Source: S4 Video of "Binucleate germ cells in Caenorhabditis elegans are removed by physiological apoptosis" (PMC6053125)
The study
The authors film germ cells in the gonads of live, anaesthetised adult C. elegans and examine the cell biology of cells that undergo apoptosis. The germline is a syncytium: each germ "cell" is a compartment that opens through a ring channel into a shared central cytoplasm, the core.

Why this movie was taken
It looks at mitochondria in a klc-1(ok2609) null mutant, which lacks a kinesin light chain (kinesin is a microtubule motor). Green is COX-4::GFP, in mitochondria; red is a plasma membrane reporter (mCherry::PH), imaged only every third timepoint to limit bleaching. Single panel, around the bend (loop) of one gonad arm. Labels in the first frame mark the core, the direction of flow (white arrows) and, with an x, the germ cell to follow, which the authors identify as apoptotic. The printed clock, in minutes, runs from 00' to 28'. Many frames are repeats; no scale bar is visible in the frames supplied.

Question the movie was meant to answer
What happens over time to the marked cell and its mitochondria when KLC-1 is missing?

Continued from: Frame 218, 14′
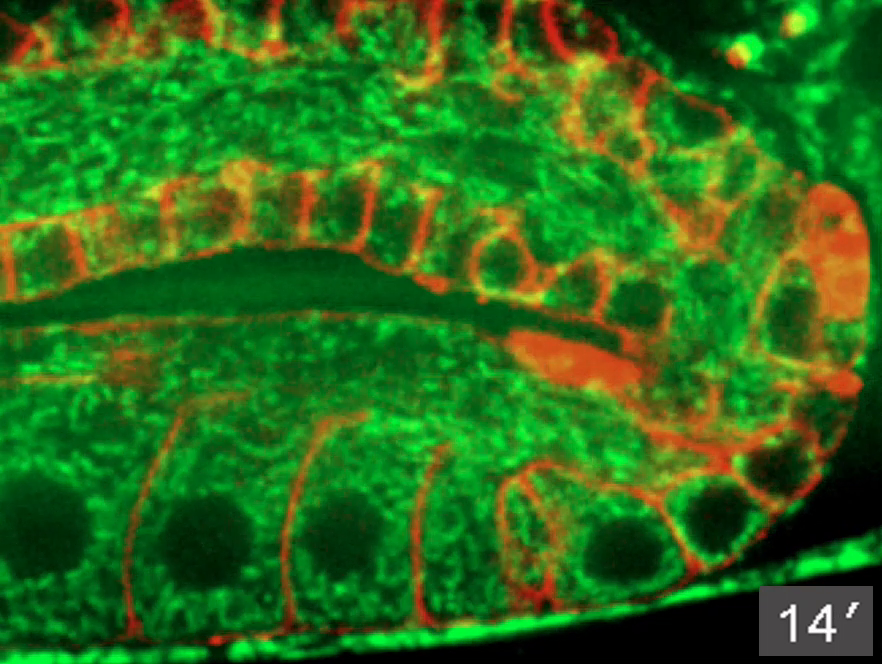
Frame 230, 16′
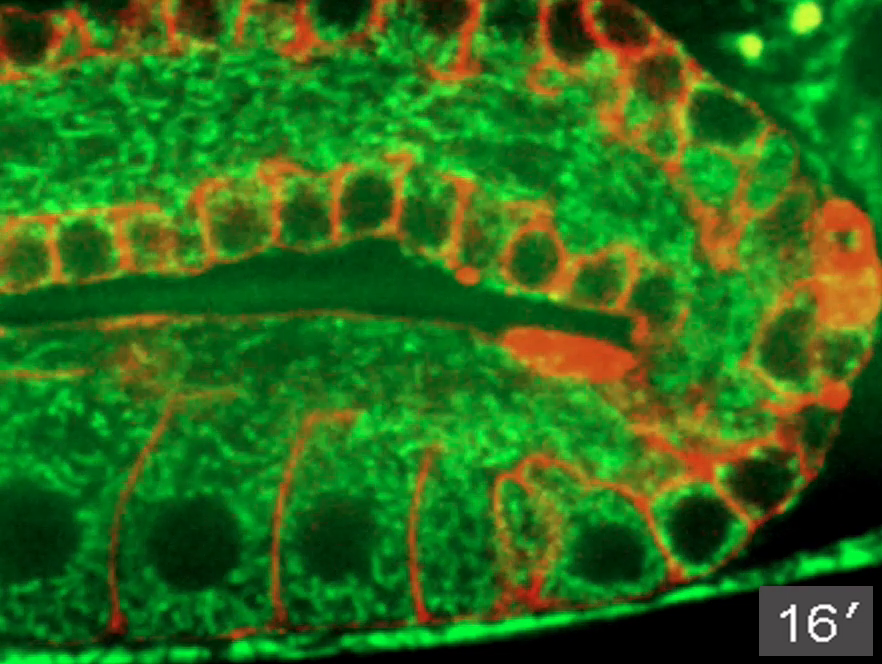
The marked cell keeps shrinking around its mitochondria at sixteen minutes, behind what looks like a closed membrane. Its profile is about a fifth smaller than at twelve minutes while the nucleus stays round and nearly unchanged, so cytoplasm is what it is losing from view. COX-4::GFP still rings the nucleus, stays dense on the stream side and is no dimmer within the remaining cytoplasm. mCherry::PH follows nearly the whole outline, with no gap to the core in this section. The outlet has now stayed undetectable since about twelve minutes while the tissue kept moving, so real constriction of the ring channel looks more likely than tilt, and the mitochondria still inside are now probably trapped. Whether losing KLC-1 caused this retention needs the wild-type comparison.

The adjacent cell, with its large dark nucleus and little COX-4::GFP, remains well defined, so sparse mitochondria there are not just a fleeting view.

The loop slips again along the arrows: the inner distal cells advance early, ease back slightly, then advance once more, while the oocyte partitions drift more steadily. The sheath could still be pulling intermittently.

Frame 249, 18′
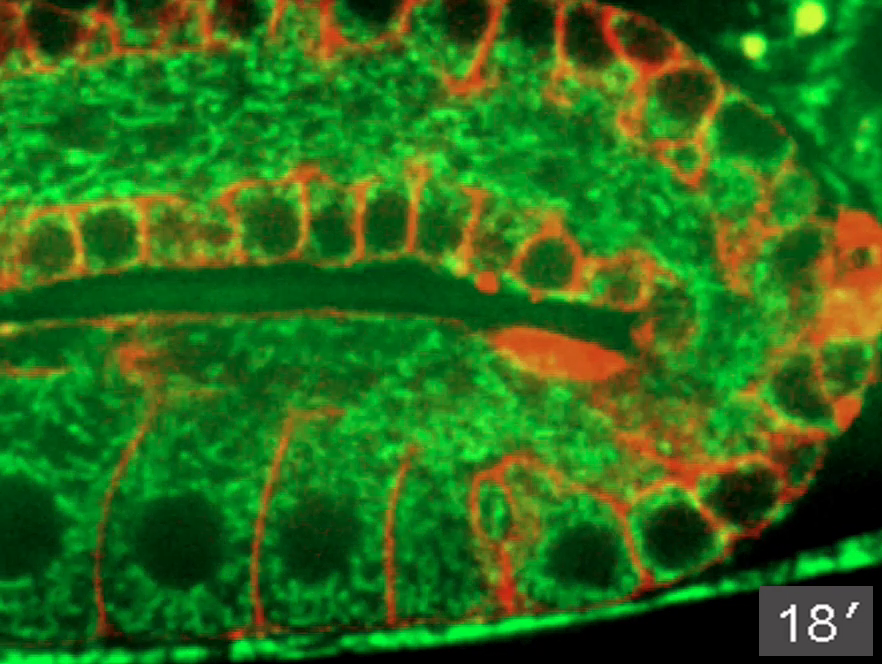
The marked cell remains sealed, as far as this section shows, and still has its mitochondria at eighteen minutes: COX-4::GFP rings a round nucleus while mCherry::PH encloses the core-facing side. There is no clear further shrinkage. The longer this state lasts as the tissue moves, the less likely tilt alone is hiding an opening, so the mitochondria are probably trapped by early ring constriction.

The mitochondria-poor neighbour loses its bright COX-4::GFP patch at the core-facing corner. That could be late export or simply a patch leaving the section.

The oocyte partitions drift steadily along the arrows, but the inner distal cells hold nearly still, then advance late as the peaked space between the arms flattens. The arms therefore move unevenly, probably under sheath tension. A narrow compartment beside the youngest oocyte also tapers from two walls to a small loop on a single membrane stalk. It may be pinching down, but other bend cells change profile too, so a shifted optical plane could explain it.

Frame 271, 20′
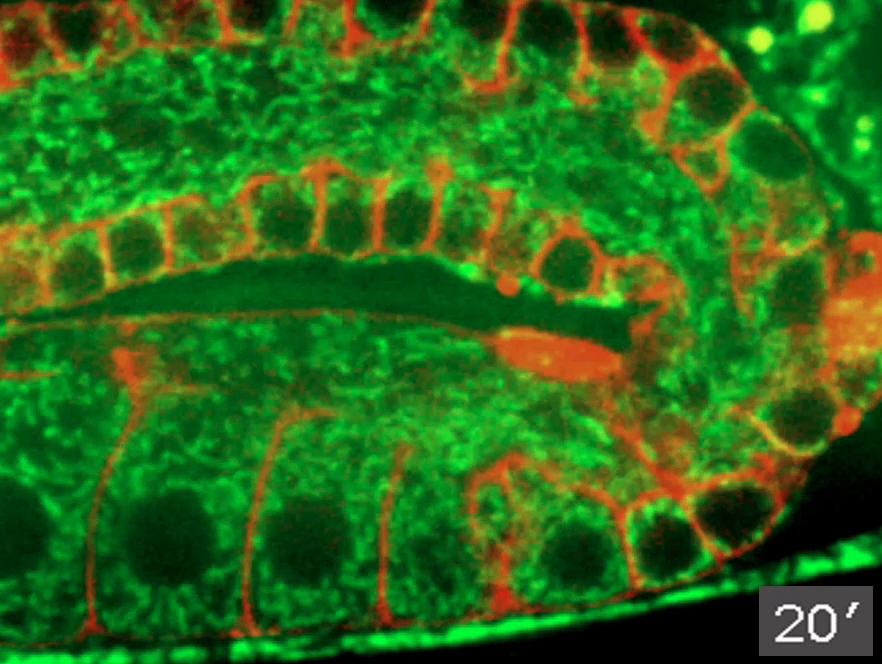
The marked cell shrinks again with its mitochondria still inside. Its profile loses about a seventh over these two minutes and becomes more angular, while COX-4::GFP still lines the nucleus as brightly as before and mCherry::PH still encloses the core side. The mitochondria-poor neighbour keeps roughly its size, which favours real shrinkage. This time, however, the nucleus looks smaller too and bend cells drop out of the section or change outline, so a shifted plane could contribute to this step. Cell shrinkage is following the apparent sealing of the ring channel and leaving mitochondria in a smaller volume.

The narrow compartment beside the youngest oocyte becomes broader and more ragged instead of closing further, which weakens my pinching suggestion and favours a change of section.

The inner distal cells advance toward the bend in uneven steps and the oocyte partitions drift away from it, as the space between the arms becomes arched again. Sheath tension is probably still deforming the loop. COX-4::GFP in the core keeps rearranging, so general mitochondrial movement continues without KLC-1.

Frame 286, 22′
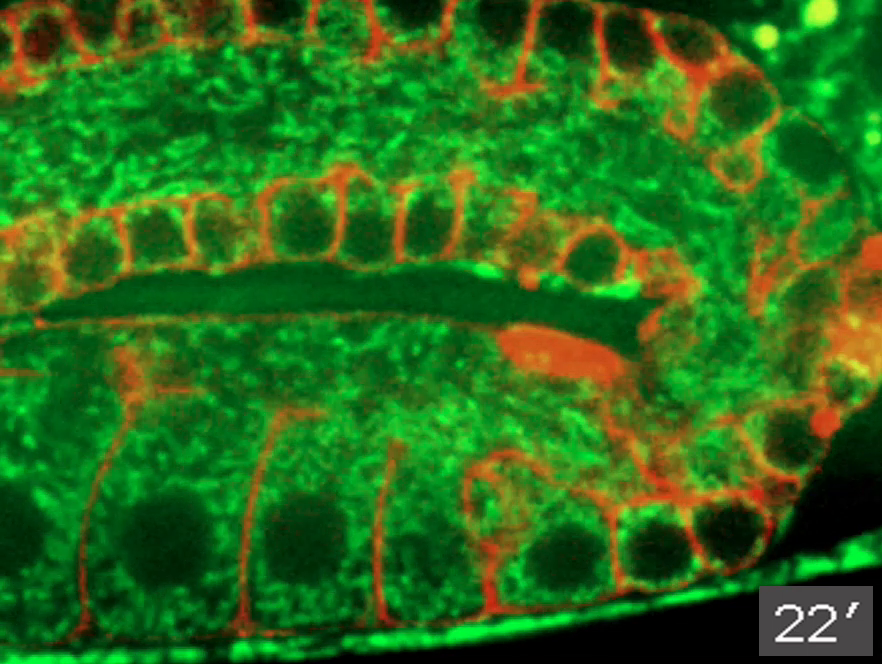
The marked cell remains sealed and loaded at twenty-two minutes, and its shrinkage pauses. COX-4::GFP still rings its nucleus and mCherry::PH still runs along the core side. Cell and nucleus look rounder and slightly broader than two minutes ago, so part of that smaller, angular profile came from a shifted section or squeezing by neighbours. Most of the shrinkage persists, though: the cell is still well below its size at eighteen minutes. The mitochondria-poor neighbour now narrows and rounds up instead, which fits the same deformation and need not mean that it is dying. The lasting result is a smaller cell with its mitochondria retained, probably trapped, and no visible clumping.

Distal cells move toward the bend in two steps, the larger one late, while the marked cell and oocytes drift away from it more gently. During the late step, small membrane-bounded compartments containing mitochondria become clear at the outer bend. They probably entered the optical plane, since pinching off so abruptly during tissue movement would be hard to establish.

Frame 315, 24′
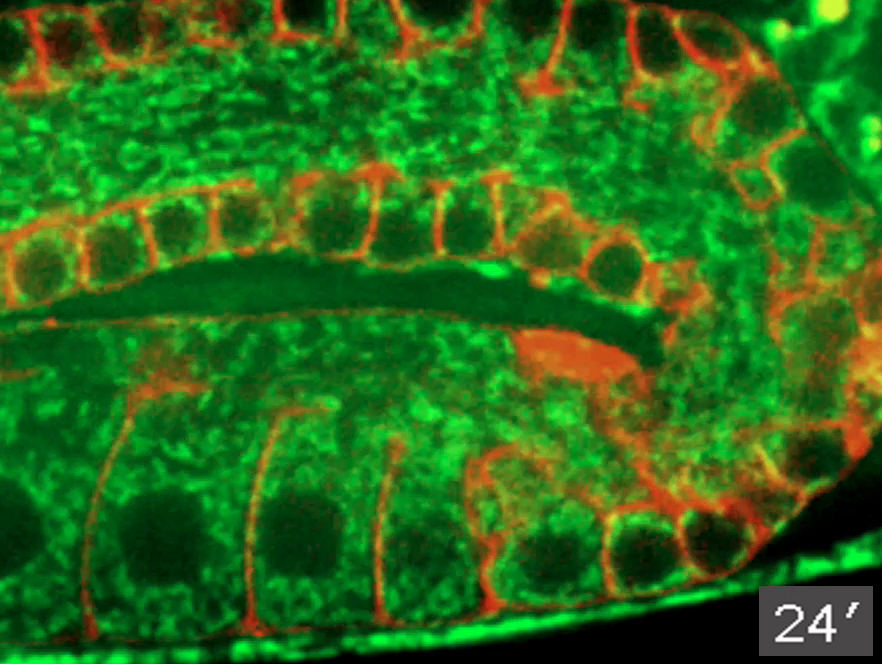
The marked cell, now beside the youngest oocyte, remains apparently sealed with its mitochondria inside at twenty-four minutes. COX-4::GFP still edges its nucleus, strongest on the stream side, and mCherry::PH still crosses the core-facing side. Its size has barely changed in this interval, leaving it about a third smaller in profile than at eight minutes but not collapsed. The mitochondria-poor neighbour, which narrowed earlier, now also holds its size.

The bend stays nearly still, then shifts late as distal germ cells on both sides of the core advance. The oocyte row no longer drifts as one: its oldest partitions ease toward the bend, the next hardly moves, and the marked cell slips away from the bend. The row is therefore slightly compressed, probably by uneven sheath tension, which corrects any reading of uniform slippage.

A nearby outer-bend cell flattens from a round profile, fitting squeezing or a shifted section better than death. Core COX-4::GFP keeps rearranging, so mobility outside contrasts with retention inside the marked cell.

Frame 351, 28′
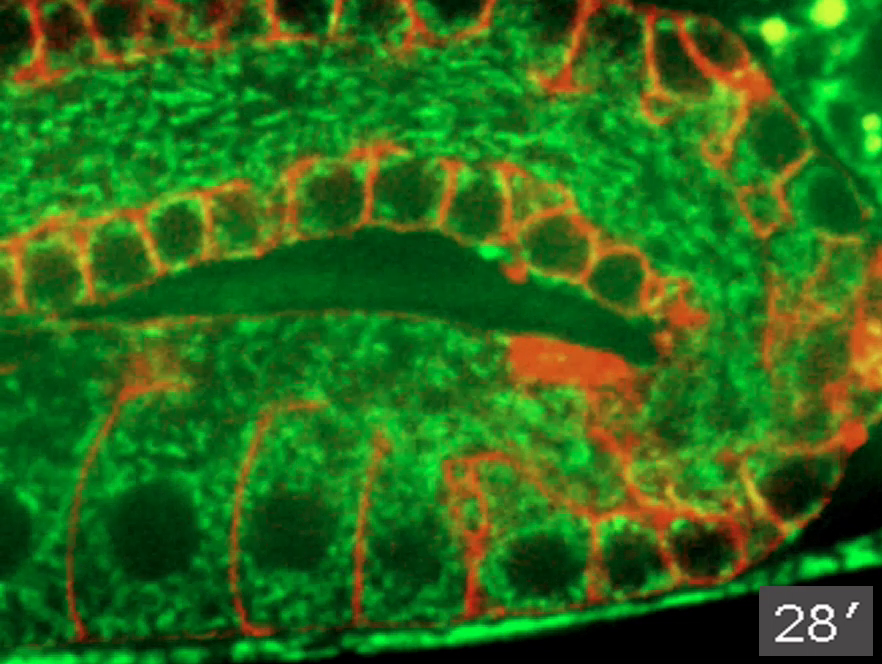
The marked cell ends the movie smaller but still holding mitochondria behind an apparently closed membrane. Its profile is about two fifths below that at eight minutes, whereas its nucleus has shrunk by only about a tenth, so the loss is mainly cytoplasm. COX-4::GFP still edges the nucleus at nearly the earlier density, without clear clumping, and mCherry::PH still crosses the core-facing side. Together with the gap seen early on, this suggests that its ring channel narrowed before the mitochondria had left and that the cell shrank around those that remained. That fits a need for kinesin light chain in export, but slow export or closure running ahead of transport cannot be excluded without wild type. Engulfment and collapse into a compact corpse are not seen.

The oocyte row, briefly compressed before, drifts along the arrows again, and its oldest partition bows, probably under renewed sheath tension. The flattened outer-bend cell regains a rounder profile, supporting reversible squeezing or a shifted section over death.

The narrow compartment beside the youngest oocyte becomes two close walls enclosing small loops. Its repeated reshaping favours folded membrane cut at changing levels over pinching. The compact body persists, blunter but without clear digestion.

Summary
The germline is a syncytium in which germ cells open into a shared core that supplies growing oocytes. Apoptotic germ cells may act as nurse cells, and the movie follows one that lacks KLC-1. At 00′ it has a round nucleus, a dense COX-4::GFP rim and a gap onto the core. The gap keeps its width to about 8′, narrows by 10′, is less than half as wide again at 12′ and is undetectable from about 13–14′, so the channel probably closes with mitochondria inside. They still edge the nucleus at 28′.

The cell also shrinks. Its profile falls by about two fifths between 8′ and 28′, mostly from about 10′ to 20′, while the nuclear profile falls by only about a tenth. A changed section should affect both, so the cell is probably losing cytoplasm. COX-4::GFP stays at nearly the same density in what remains. Engulfment is not seen.

Core mitochondria stream along the arrows faster than the cells lining them, reversing briefly near 05′ when the tissue rocks, so bulk flow does not need KLC-1. The loop rocks until about 8′, then mostly slips along the arrows, carrying the marked cell beside the youngest oocyte, probably under sheath tension.

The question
Partly answered. Without KLC-1, the marked cell closes and shrinks while keeping a substantial mitochondrial population. In the authors' wild-type movie, two dying cells instead have few or no mitochondria while still open to the core, then constrict. Other work finds that wild-type germ cells shrink and lose mitochondria together, one to two hours before becoming corpses (PMC11376560). Shrinkage at near-constant mitochondrial density therefore suggests that the mutant uncouples export from shrinkage, as expected if kinesin light chain helps mitochondria leave. The total COX-4::GFP in the section still falls by about half, in step with cytoplasm, so some mitochondria may have left with cytoplasm or moved out of the plane. One cell in single optical sections, ending before a corpse forms, cannot establish the role alone.

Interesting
1. The marked cell's distal neighbour, clear from 14′, has little COX-4::GFP. If it exported its mitochondria, KLC-1 is not strictly required. Low confidence, because its history is out of view. Z-stacks following such cells from earlier, with photoconvertible mitochondria, would test this.

2. The core stream passes the marked cell's open mouth for about ten minutes without emptying it. Flow alone may therefore not draw mitochondria out, and motors may have to carry them to the mouth. Moderate confidence in the flow, low in the inference. Tracking single mitochondria in the neck, in mutant and wild type, would test it.

3. The narrow compartment beside the youngest oocyte holds mitochondria at 00′ but is reduced to close walls and small loops by 28′. A small germ cell may be emptying or its partitions merging; folded membrane remains possible. Low to moderate confidence. Volume imaging with a nuclear marker would show whether it is a cell.

4. The compact bodies stay rich in mCherry::PH and poor in COX-4::GFP. In the wild-type movie, a shrunken cell already without mitochondria later fills with the membrane marker, so these are probably corpses. If so, either their mitochondria left despite the mutation or they were degraded or their GFP quenched. I am confident of the contrast, not its cause. An acid-stable mitochondrial tag and a sheath engulfment marker would separate these.

